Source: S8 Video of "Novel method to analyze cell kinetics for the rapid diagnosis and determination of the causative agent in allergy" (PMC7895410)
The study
The authors test an allergy assay in which human granulocyte-rich blood cells from a volunteer without allergy are placed in a gradient of a test sample (patient serum, or supernatant of a subject's lymphocytes cultured with a suspected allergen), and cell velocity and distance travelled are measured.

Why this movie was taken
It is one of a cedar pollen series (0, 0.5, 5.0 and 50 µg/ml extract, plus a subject without the allergy). Here the sample is supernatant of lymphocytes from a subject with cedar pollen allergy, symptom-free at blood collection, cultured for 48 h with 5.0 µg/ml extract. Single panel, transmitted-light microscope view in an EZ-TAXIScan chamber; no fluorescent marker is described. Cells were loaded in the lower well and shifted near the observation area; the sample was added to the upper well. The gradient length is 250 µm and the observation area 4 µm deep. Images were recorded every 2 min; the file has 25 frames, with no printed clock or scale bar, so its exact time span is unsure.

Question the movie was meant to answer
How, if at all, do the cells behave over time in a gradient of this supernatant?

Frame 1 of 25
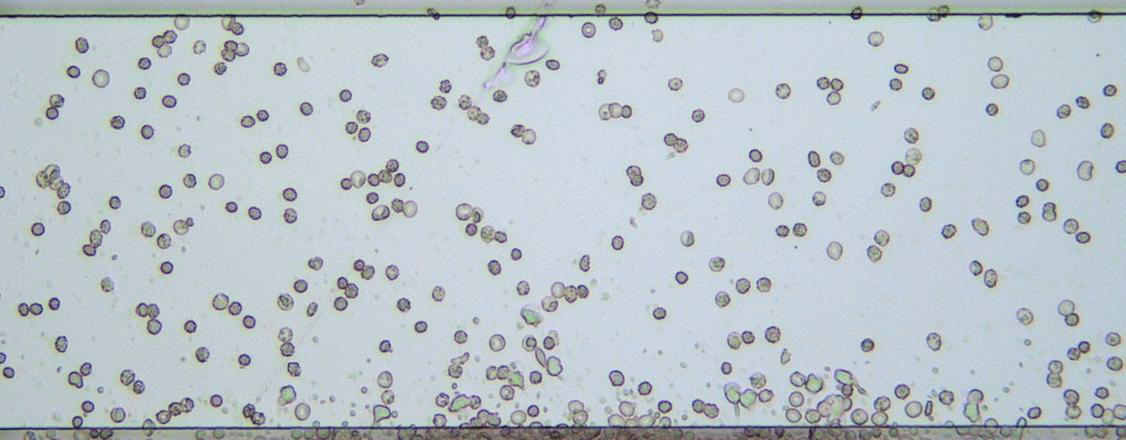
Neutrophils, with some eosinophils, should make up most of the responsive cells in this granulocyte-rich preparation from a non-allergic donor. Granulocytes normally read chemoattractants through G-protein-coupled receptors, push out actin-rich fronts toward the higher concentration and contract their rear with myosin. Here the attractant, if there is one, would be whatever the allergic subject's lymphocytes released during 48 h with cedar pollen extract, possibly chemokines such as CXCL8. It diffuses from the upper well toward the cells loaded below, so the granulocytes act as living sensors, and directed crawling up the gradient would be the positive readout.

At this first time point the likely responders are crowded at the lower terrace edge, where several larger, irregular or elongated cells lie among small debris or platelet-sized particles. A few may already be polarised, though the 4 µm ceiling also flattens cells and one frame cannot show movement. Most cells across the terrace are instead small, round and dark-rimmed, some with bumpy outlines. They are probably residual, partly crenated red cells, about 7–8 µm wide if the two edges mark the 250 µm gradient. Their spread to the far edge probably reflects loading flow, so position alone is not evidence of chemotaxis.

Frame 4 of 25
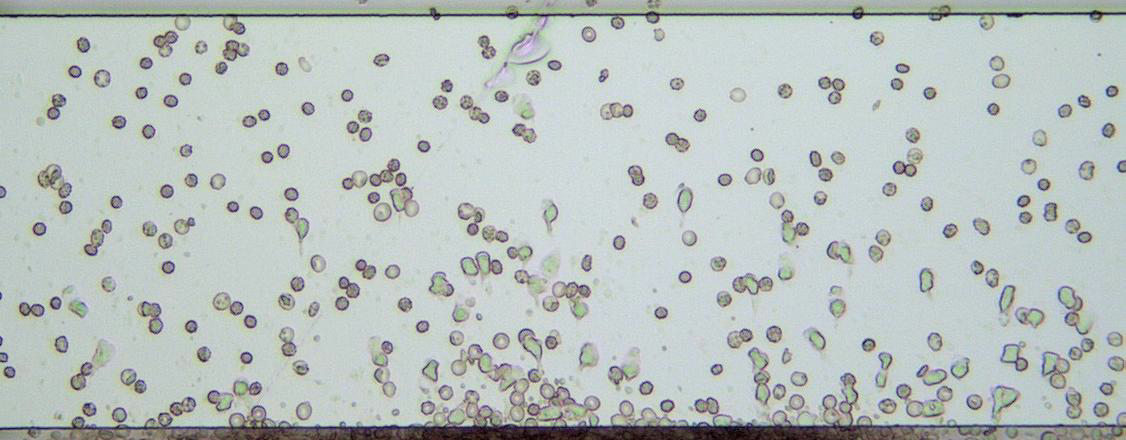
The granulocytes have polarised and are crawling up the terrace toward the sample well. Few had left the loading edge at first. More emerge in each frame, and by about 6 min dozens occupy the lower half and one has come close to the far edge. Several have a broad front facing the sample and a thin tail trailing back, the layout expected of actin-driven protrusion and myosin-driven rear retraction.

The red cells act as an internal control: most stay in place while granulocytes pass between them, so flow cannot explain the advance. If successive sightings of the leader are one cell, it covered roughly 15–25 µm/min, plausible for neutrophils, though 2 min gaps make identity uncertain.

Aligned polarity favours chemotaxis, probably to lymphocyte-released chemokines. But cells starting at one edge would also spread upward by random motility, and this movie alone cannot attribute the attraction to pollen stimulation. The staggered departure may reflect crowding, differing sensitivity or a still-developing gradient.

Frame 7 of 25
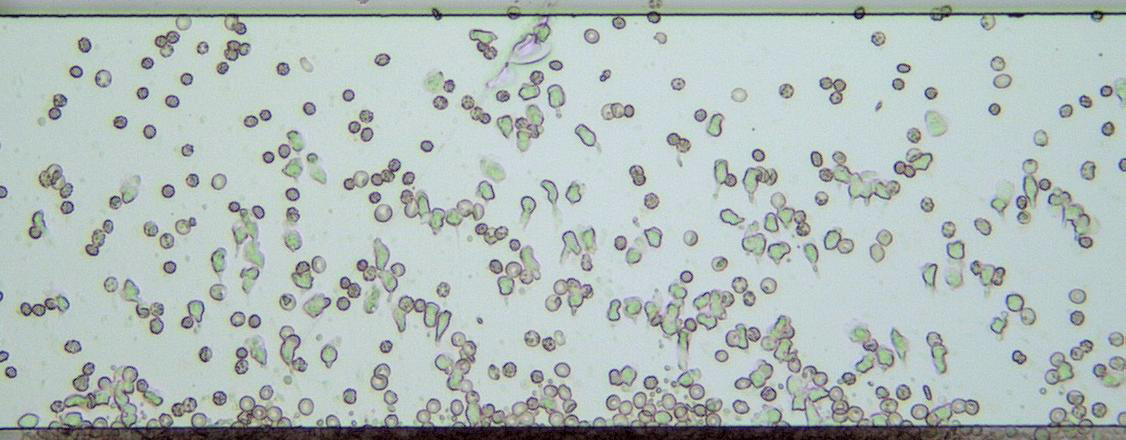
The granulocytes are now moving up the terrace as a population rather than as a few scouts. Between about 6 and 12 min, many more cross from the loading edge, the main body reaches the middle of the terrace and several cells come close to the sample side. The broad advance is roughly 50–70 µm in 6 min, about 10 µm/min, slower than the leader estimated earlier. Departures do not empty the loading zone: granulocytes there are at least as plentiful as at 6 min, while their share in the half nearest the sample rises from about a tenth to over a quarter, so new cells replace those that leave. Most tails still trail toward the loading edge, which favours biased migration, although spreading from a continually supplied edge could add to it.

Granulocytes also gather in clumps and chains. One cluster of about four in mid-terrace had separated within a frame, so such contacts can be brief. In other systems, neutrophils relay signals through LTB4 (PMC7372224); here, crowding or steering around stationary red cells could equally produce the groups. One cell near a cluster is drawn into a long strand, probably because its rear is slow to detach.

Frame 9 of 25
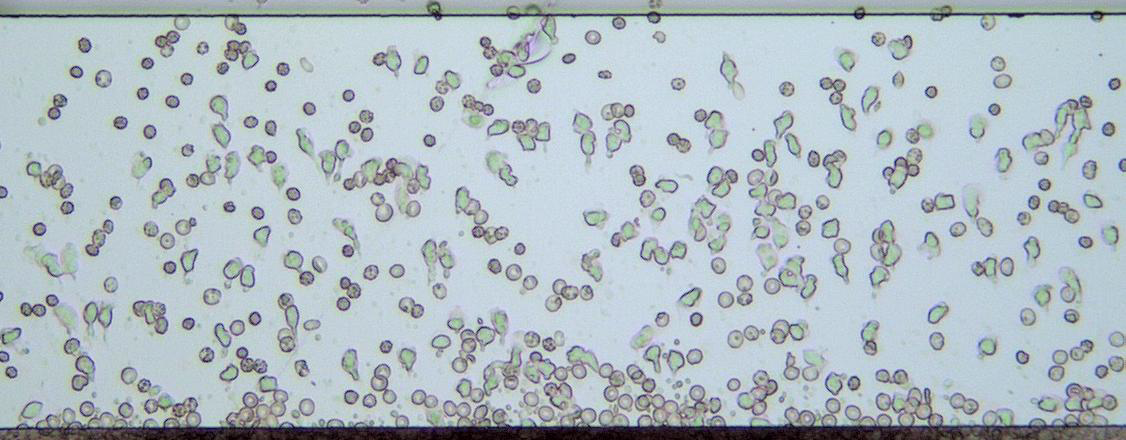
Granulocytes keep streaming up the terrace and now occupy its full depth, with close to half of them in the half nearest the sample, while new polarised cells still leave the loading edge, so recruitment continues.

The large mid-terrace cluster shifted about 30 µm up in the first 2 min, roughly 15 µm/min, then loosened with less net advance. Most tails still trail toward the loading edge, but a few cells lie sideways, so steering is biased rather than perfect. Crowding, repolarisation or a shallower gradient could explain this.

The first granulocytes are leaving the terrace: at about 14 min one straddled the far edge and others lay just beyond it, and now another has its front at the edge. About five that had gathered beside a fibre-like object, roughly 30 µm short of the edge, have partly spread, with about three still there, so their passage is not yet complete. Some red cells in the granulocytes' path shift slightly, probably nudged in the shallow space, whereas distant ones stay put, again arguing against bulk flow.

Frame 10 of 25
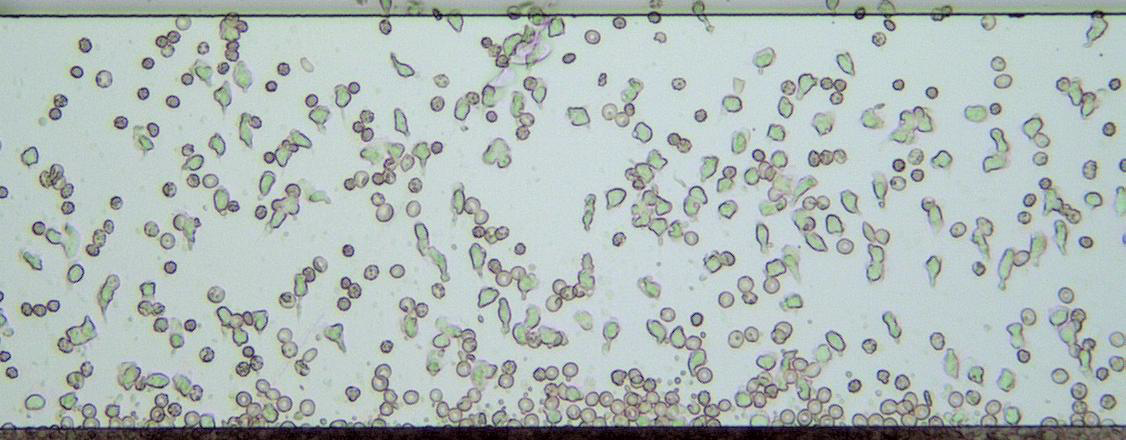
The granulocytes keep chemotaxing up the terrace at about the earlier pace. Three near the centre appear to advance 25–30 µm in 2 min, about 13 µm/min, and join a clump of roughly six. Since many broad fronts still face the sample and most tails trail behind, the cells probably still sense a usable gradient. The clump could reflect convergence on similar paths or crowding; neutrophil relay signalling remains possible but is not shown.

Red cells move only where granulocytes touch them. In mid-terrace, two neighbours are displaced 6–9 µm in different directions beside a newly arrived granulocyte, and another is pushed sideways about 4–5 µm, while nearby untouched red cells stay put. This is the pattern expected of crawling cells shoving through the shallow space, and it again excludes bulk flow.

Some granulocytes now lie at or just beyond the far edge, supporting the suspected exits. Others still occupy the lower quarter, so the advance remains staggered.

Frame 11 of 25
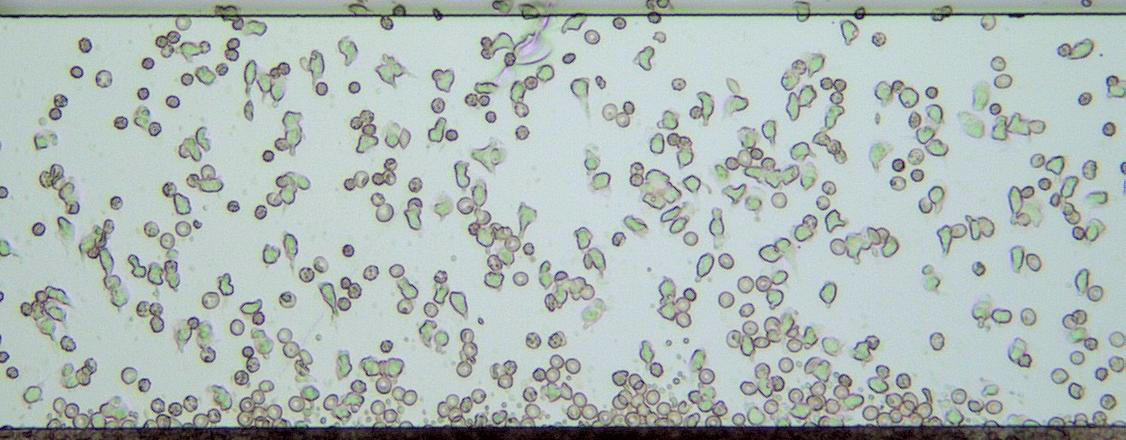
The granulocytes keep chemotaxing toward the sample, and their mid-terrace clump is again breaking up and re-forming rather than settling into a stable aggregate. About four cells are now tightly packed roughly 12 µm further up, while others lie separately beside them. A granulocyte that had been touching two red cells has left, and those red cells remain in place, so these contacts are readily broken. Neutrophil swarming would normally draw cells toward a persistent centre; brief crowding along a shared route fits better here.

Below, two granulocytes appear to advance roughly 17–25 µm, about 8–13 µm/min, so the pace has not clearly fallen. A small dark red cell seems to have travelled about 15 µm upward with them, probably pushed or loosely stuck, while untouched red cells nearby hardly move.

Near the far edge one group has thinned, consistent with continued exit. Polarised cells still occupy the lower terrace, so the response is ongoing, though some obliquely oriented cells show that steering remains imperfect.

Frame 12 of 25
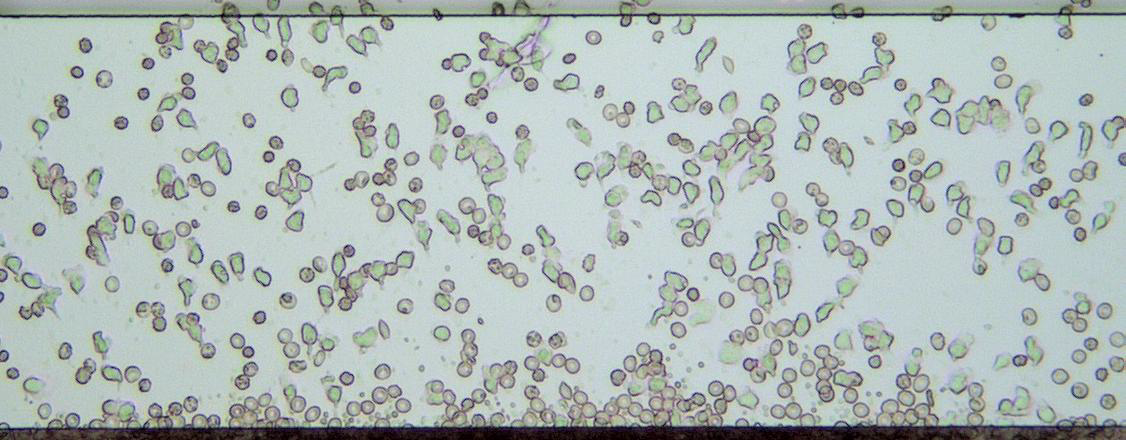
The granulocytes keep climbing toward the sample, and their clumps again change faster than a stable swarm would. The tight mid-terrace clump has opened out, while just to its side about seven or eight cells now crowd together higher up, where fewer had lined up below a small group of red cells. Individual identities are uncertain, but the cells there seem to have advanced some 15–25 µm in 2 min, about 8–12 µm/min, so the pace holds.

This new crowd reworks the red cells in its path. One pale red cell appears to be carried nearly 20 µm upward, its neighbours shift roughly 6–10 µm, and one moves slightly backward, whereas an untouched trio and a lone pale cell nearby stay put. Crawling granulocytes probably push or drag them. The obstacle may also have briefly held the leaders while followers caught up, though attractant relay remains possible.

More granulocytes reach the far edge, and several tails still trail toward the loading side, consistent with a readable gradient.

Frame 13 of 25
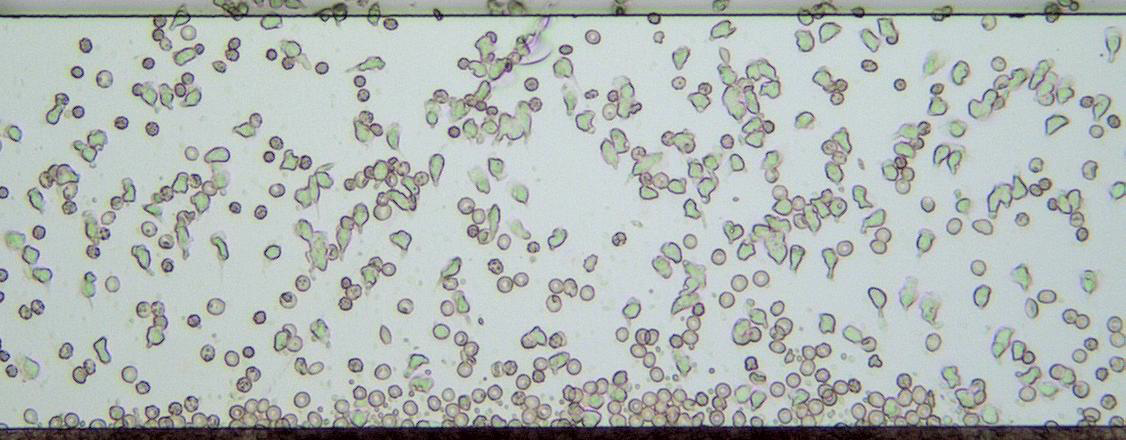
The granulocytes keep chemotaxing, and the crowd that had built up beside the red cells has moved on, so it was a passing traffic jam rather than a swarm centre. Its front now lies roughly 25-35 µm nearer the sample, perhaps 12-17 µm/min, though individual identities are uncertain.

Behind it, followers converge into a new mid-terrace clump among several red cells. Two granulocytes just below still trail long tails toward the loading side, probably rears that are slow to detach while the fronts read the gradient.

Red cells again move selectively. In a group of four near the sample, three hold position beside a newly arrived granulocyte while the fourth appears about 16 µm further up, probably pushed; a lone neighbour has not moved.

Fewer granulocytes remain just below parts of the far edge, consistent with exit. The lower terrace now holds mainly red cells, with only scattered granulocytes, so the supply of responders may be starting to run down.

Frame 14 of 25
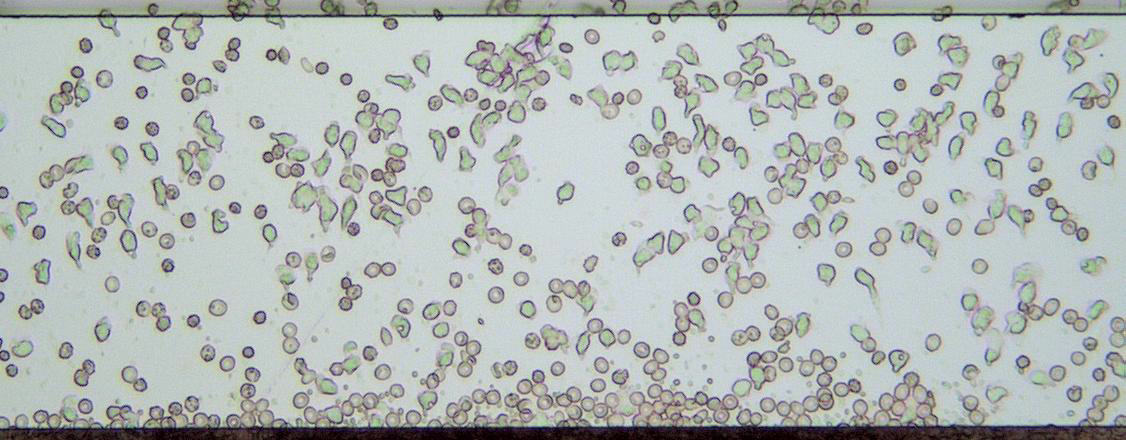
The granulocytes keep chemotaxing without clear slowing. A relatively isolated one near the centre advances about 26 µm in 2 min, roughly 13 µm/min. The mid-terrace clump formed a frame ago has opened and moved on, leaving a fresh knot of about six followers behind it, which again fits passing traffic better than a fixed swarm centre.

Red cells show how much force this crawling exerts. Two from the clump seem to have been carried about 20–30 µm upward, and a small dark one shifted a similar distance with granulocytes ahead, whereas a neighbouring pair and a lone cell stay put.

Near the sample edge, about ten granulocytes now pack beside a fibre-like object where fewer stood before. It may obstruct their exit, though local attractant relay cannot be excluded.

The loading side is now mostly red cells with only a few granulocytes, strengthening the idea that the pool of responders is running down while those on the terrace still read a gradient.

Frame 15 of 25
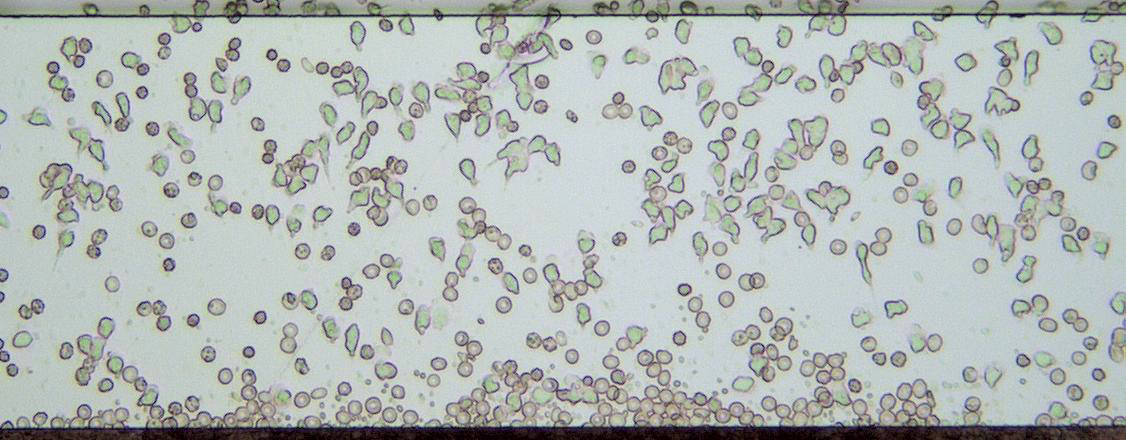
The granulocytes keep chemotaxing, and the pack beside the fibre-like object near the sample edge has thinned to a few cells. I suggested that the object might obstruct exit, but any hold-up was brief, and the loosening also argues against a lasting swarm centre there. Some of those cells probably crossed: granulocytes next to the object now touch the far edge, and blurred cells have newly appeared just beyond it in the sample well. Others may have spread sideways.

The mid-terrace knot of about six has opened too, with its likely members some 25–30 µm closer to the sample. Below them, a long-tailed granulocyte advances only about 15 µm, roughly 7 µm/min. Its tail shortens slightly but still trails, probably because rear release limits its speed, although its front still points up the gradient.

Red cells among the passing granulocytes shift about 8–10 µm, some toward the sample and others backward, while an untouched trio stays put, so contact rather than flow moves them. A few granulocytes still climb from the loading side, including a small fresh group, so the supply is low but not exhausted.

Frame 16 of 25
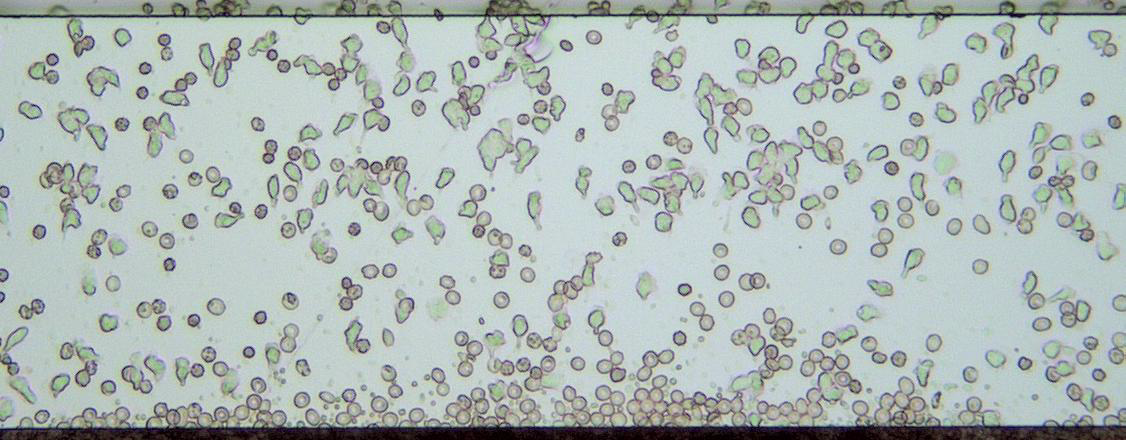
The granulocytes are still chemotaxing, and the pool of responders is not yet exhausted. I suggested that it was running down, but several fresh elongated cells now leave one end of the loading side, so recruitment continues, perhaps from late or less sensitive cells.

The slow, long-tailed granulocyte has probably released its rear. The likely same cell is now compact and about 25 µm further up, roughly 13 µm/min against about 7 before. Stretching followed by detachment and catch-up is the rhythm expected when myosin-driven retraction intermittently limits crawling, though identity across 2 min is uncertain.

The chain of about five cells that lay behind the sample edge has dispersed upward, while followers pack into a new mid-terrace knot, again resembling traffic. Where one granulocyte appears to have squeezed past, two red cells shift about 15 µm backward, whereas several neighbours hold still. That is consistent with pushing by contact and not with flow.

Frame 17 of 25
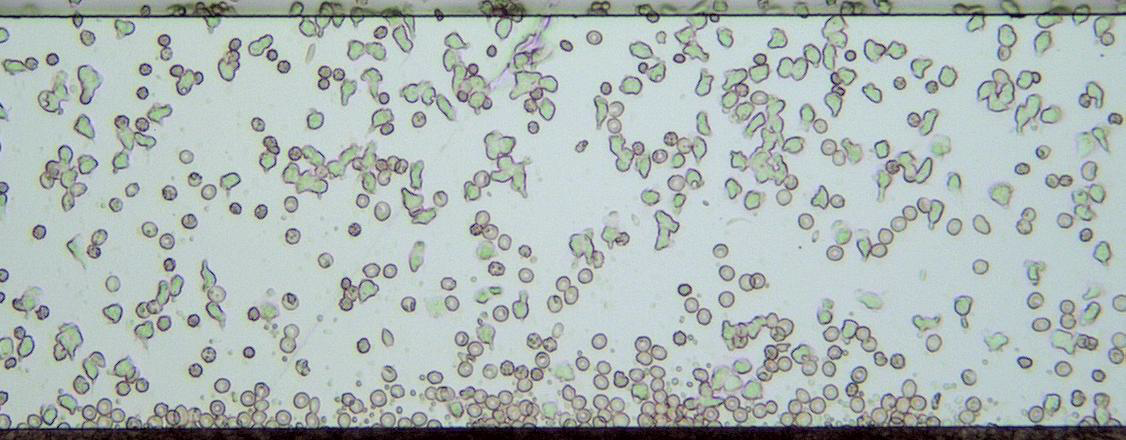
The granulocytes are still chemotaxing toward the sample, but crowding now slows some of them more than others. The large mid-terrace knot beside the red cells stretches into a chain: its leading end lies roughly 25 µm nearer the sample, while its base has moved only about 12 µm and three or four cells there remain tightly packed. A follower just behind advances about 10 µm, or 5 µm/min. In the looser neighbouring group, likely matches cover 20–28 µm, so the gradient is probably still readable and the slowing local. The knot persists longer than some earlier ones, yet its leaders leave, which favours a queue over a swarm centre; relay signalling is not excluded.

Red cells beside advancing granulocytes shift about 5–13 µm, mostly upward, while an untouched pair stays put. One red cell hardly moves despite a granulocyte touching it, so contact does not always dislodge its neighbour.

Fresh granulocytes also emerge among the red cells at the central loading edge, so recruitment is not confined to one end.

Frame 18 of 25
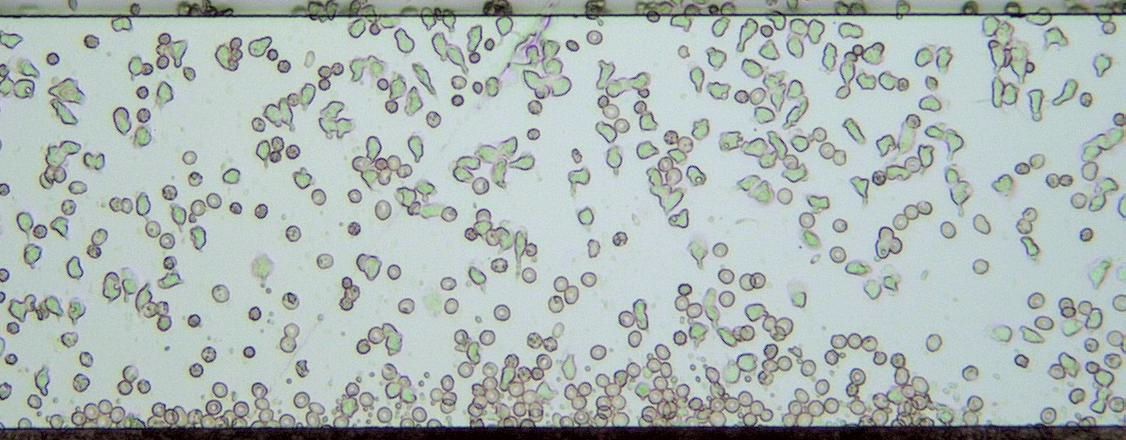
The granulocytes are clearing their traffic jam, which supports my reading of a queue rather than a swarm centre. The packed base of the large mid-terrace knot has opened into about five separate or loosely touching cells, probably 12–20 µm nearer the sample, and those ahead have spread apart too. Two likely followers gained only 7–9 µm, partly sideways, so local crowding probably still limits some cells.

To its side, four granulocytes converge beneath a few red cells. Likely matches advanced 12–15 µm, or 6–8 µm/min, and three now touch in a new queue. Obstruction explains this well, though attractant relay could add to it.

One red cell is displaced about 13 µm upward with a granulocyte directly behind it, probably pushed, while the red cell just below has not moved. A few elongated granulocytes still climb from the loading side, and tails there mostly trail away from the sample, so the gradient probably remains readable.

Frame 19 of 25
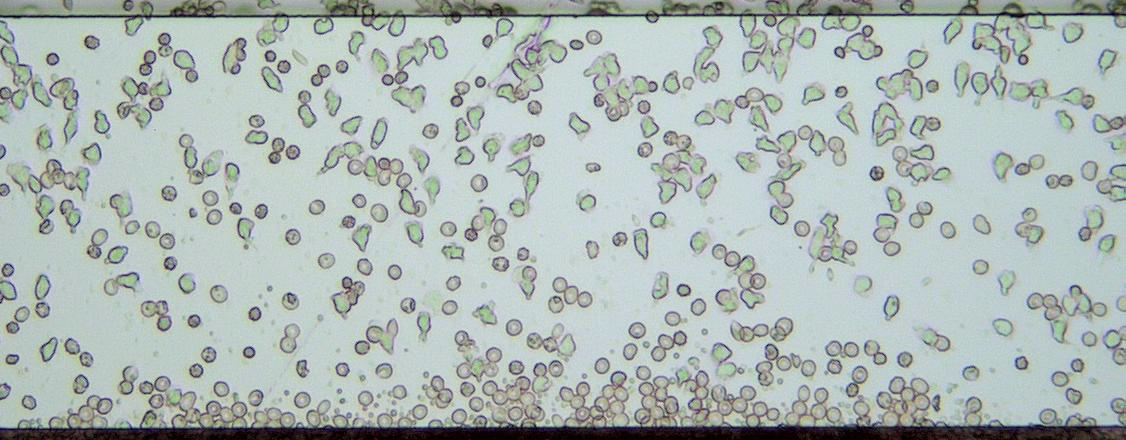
The granulocytes are still chemotaxing, with queues breaking up and new ones forming near the sample. The cells left from the large mid-terrace knot have separated further, as expected of a dissolving queue, while a new clump of about six forms among red cells higher up. The leaders there gained only about 5–10 µm while followers seem to have closed some 20 µm or more, so the clump probably grew by catching up from behind. Relay signalling could add to this.

Speeds differ sharply between neighbours. One isolated granulocyte probably advanced about 30 µm, or 15 µm/min, while the rounder one behind it gained only about 9 µm. That cell may be between cycles of protrusion and adhesion, since crowding does not explain its lag.

A small crenated cell on the faster granulocyte's route is turned and displaced about 12 µm sideways and backward, whereas untouched red cells nearby stay fixed. Few granulocytes remain among the red cells at the loading edge, so recruitment is now sparse.

